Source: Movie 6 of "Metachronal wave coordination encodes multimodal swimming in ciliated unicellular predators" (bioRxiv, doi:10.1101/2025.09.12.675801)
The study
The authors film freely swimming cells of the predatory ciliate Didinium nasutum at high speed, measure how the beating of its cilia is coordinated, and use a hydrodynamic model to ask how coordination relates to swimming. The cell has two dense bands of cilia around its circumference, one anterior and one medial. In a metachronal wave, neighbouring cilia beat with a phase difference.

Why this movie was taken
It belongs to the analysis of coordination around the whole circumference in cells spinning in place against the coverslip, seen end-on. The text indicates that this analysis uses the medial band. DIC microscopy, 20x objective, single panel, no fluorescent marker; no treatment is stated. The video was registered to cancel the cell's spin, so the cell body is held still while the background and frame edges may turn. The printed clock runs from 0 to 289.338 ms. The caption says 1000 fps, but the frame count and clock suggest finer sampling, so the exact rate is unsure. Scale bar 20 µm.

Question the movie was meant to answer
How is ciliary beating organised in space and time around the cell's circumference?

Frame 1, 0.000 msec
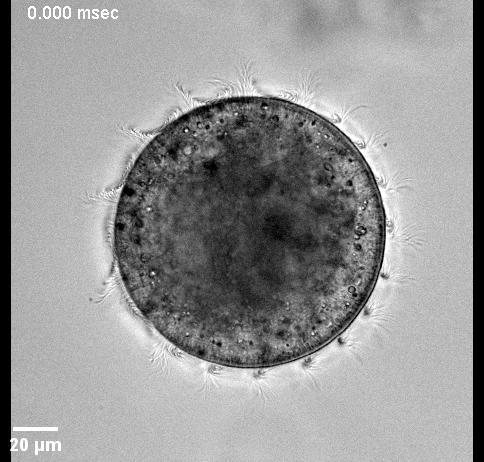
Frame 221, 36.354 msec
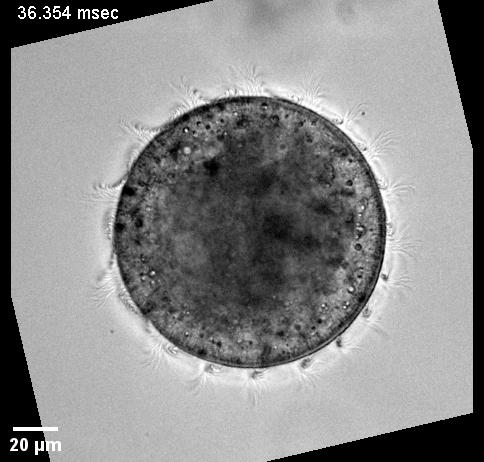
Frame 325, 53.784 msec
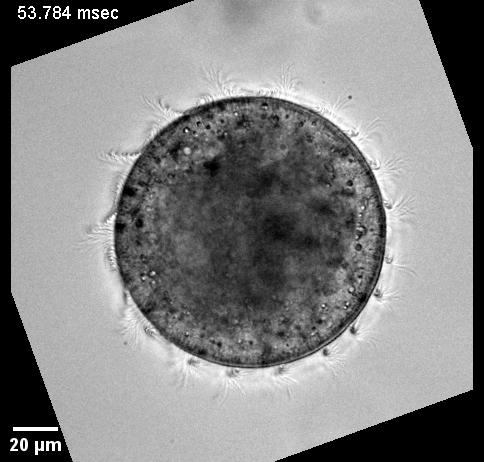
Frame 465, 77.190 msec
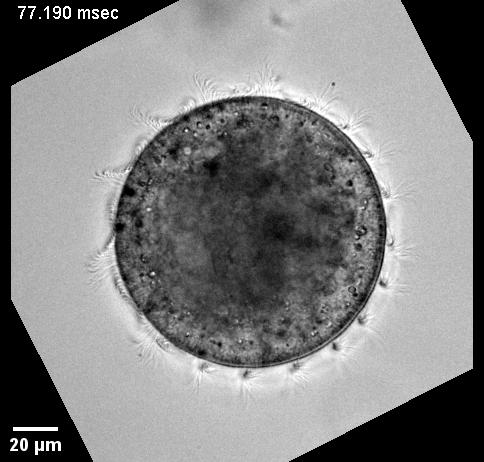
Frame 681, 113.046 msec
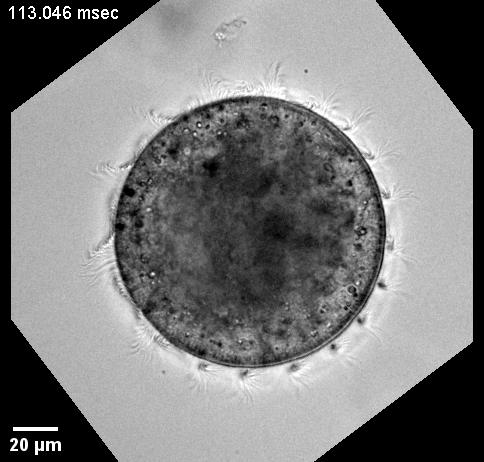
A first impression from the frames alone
Slow phase creep of about a quarter cycle between sectors without gaining or losing a crest. By the end, the sector leading into the tight arc is about a quarter cycle ahead of the arc's middle, while the count stays near 17. A quarter cycle over about 8.5 beats would be a mean frequency mismatch of roughly 3% if it built up evenly. In a closed ring without defects the number of waves cannot change smoothly, so the wave must be compressed in one place and stretched in another. The cell may be strained toward a phase slip, or may be relaxing elastically between wavelength patterns. Which of these is inference.

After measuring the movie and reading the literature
Ciliary wave slowly shifts phase in one cell
In one spinning Didinium filmed for 0.29 s, cilia in the middle of the tightly spaced side fell about a fifth to three-tenths of a beat behind those just upstream, bunching the travelling wave in one place and stretching it in another, with no loss of its 17 crests detected.

Two limits come first. The test that should separate true beat timing from changing appearance as the cell turns was not decisive, and the film is too short (0.29 s, about 8.5 beats) to show where the drift leads. This is one cell.

Didinium swims with a belt of cilia whose beats form a wave running round the cell. In this cell the wave is tight on one side and broad on the other, as the authors report. I unwrapped the rim and followed beat phase at every angle in five image measures, from the base of the cilia to their tips. In five of five, the middle of the tight arc fell behind the sector leading into it, by 0.18-0.29 cycle in 221 ms after registration was corrected. Registration error explains only 0.02-0.03 cycle. The wave stayed at 17 crests in five of nine measures; the other four wander, I think where signal is weak. Crests bunched on entering the arc in four of five measures and spread out on leaving it in five of five. That matches the first reader's geometry, although the drift is uneven in time.

Several results count against a simple reading. A pattern fixed to the microscope fits as well as one fixed to the cell, and allowing for it could remove up to half the drift in some measures. Measures disagree in sign in one sector. In Movie 4, a cell with an even wave, two intensity bands spread as much as in Movie 6, although the drift there is much less persistent. I put about 65% on the creep being mainly true timing.

Cause is untested. Slightly different beat frequencies or coupling are plausible. A bounded wobble or relaxation seems likelier than strain heading for a slip, but nothing here decides it. In Movie 7, a sector falls nearly a full beat behind before coordination is lost. That is one event, with an unsteady crest count beforehand and a much faster drift, so it may be the start of the failure and not its cause.

The paper prints what looks like this cell's kymograph (Fig. 3D.a), and describes global phase locking and a typically stable order parameter. In the passages and figures I looked at, it does not measure sector drift. The nearest work is on rotor chains, where wave 'wobbles' sometimes end in slips, and on Volvox, where a frequency bias goes with slips. What remains new is a measured sub-cycle creep in the closed ring of one ciliate: a modest new case of a known kind.

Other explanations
1. Changing appearance as the cell turns about 90 deg under DIC or uneven light, or a lab-fixed effect such as a tilted coverslip. For: a lab-only model fits as well as a cell-only one; with lab harmonics in the true rotation direction, lead-minus-tight falls from 0.83-1.45 Hz to 0.50-1.28 Hz, i.e. up to about half in some measures and not at all in one; best half-to-half lag is 10-15 deg in the lab-fixed direction. Against: agreement of intensity and texture in sign for the two key sectors; Movie 4 turned 77 deg with less persistent drift. About 25-30% as main cause.

2. Strain building toward a phase slip. For: no clear saturation; in Movie 7 (1 of 1 break) a lagging sector bunches crests at its upstream edge and coordination is then lost. Against: Movie 6 ends with no slip detected; Movie 7's drift is several times faster and may be the start of the failure. About 20%.

3. Wavelength pattern sliding round the cell. For: drift correlates with local wavenumber, r=-0.41 to -0.81. Against: 70-105 deg is tight and does not lag. About 10%.

4. Registration error: rejected as main cause; 0.02-0.03 cycle.

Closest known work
Nearest, opened: PMC6097603, a chain of six driven colloidal rotors with a 1% frequency bias. Same: 'wobbles', phase perturbations of a travelling wave while frequency-locked, some ending in a slip. Differs: artificial, open chain.

PMC4528573 (opened), Volvox. Same: about 10% spread in apparent beat frequency within a metachronal wave; recurrent full-cycle slips attributed to steep local frequency bias. Differs: many cells, completed slips, no closed ring.

PMC7017328 (opened by keyword), Stentor membranellar band. Same: one wave along a ciliate's circular band. Differs: no sector phase drift in the passages read.

Seen only as abstracts, not opened: PMC10556628, PMC9940908.

What is left as new: a measured sub-cycle phase creep between sectors in the closed ciliary ring of a single free-living ciliate, in one cell.

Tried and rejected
Band-pass/Hilbert phase (edge artefacts; replaced by 2- to 3-beat lock-in windows). Registration error as main cause (measured, removed). Repeated frames: none identical among the 583 kept. Winding changes in 4 of 9 measures as real slips: rejected because 5 measures are constant, though that is a judgement about signal quality. Total crest counts of 16 in some end maps: same reason. The steep flank near 305 deg, cited in my first draft, is partly a phase jump at weak signal and is no longer used. Lab-fixed appearance: tested, not excluded.

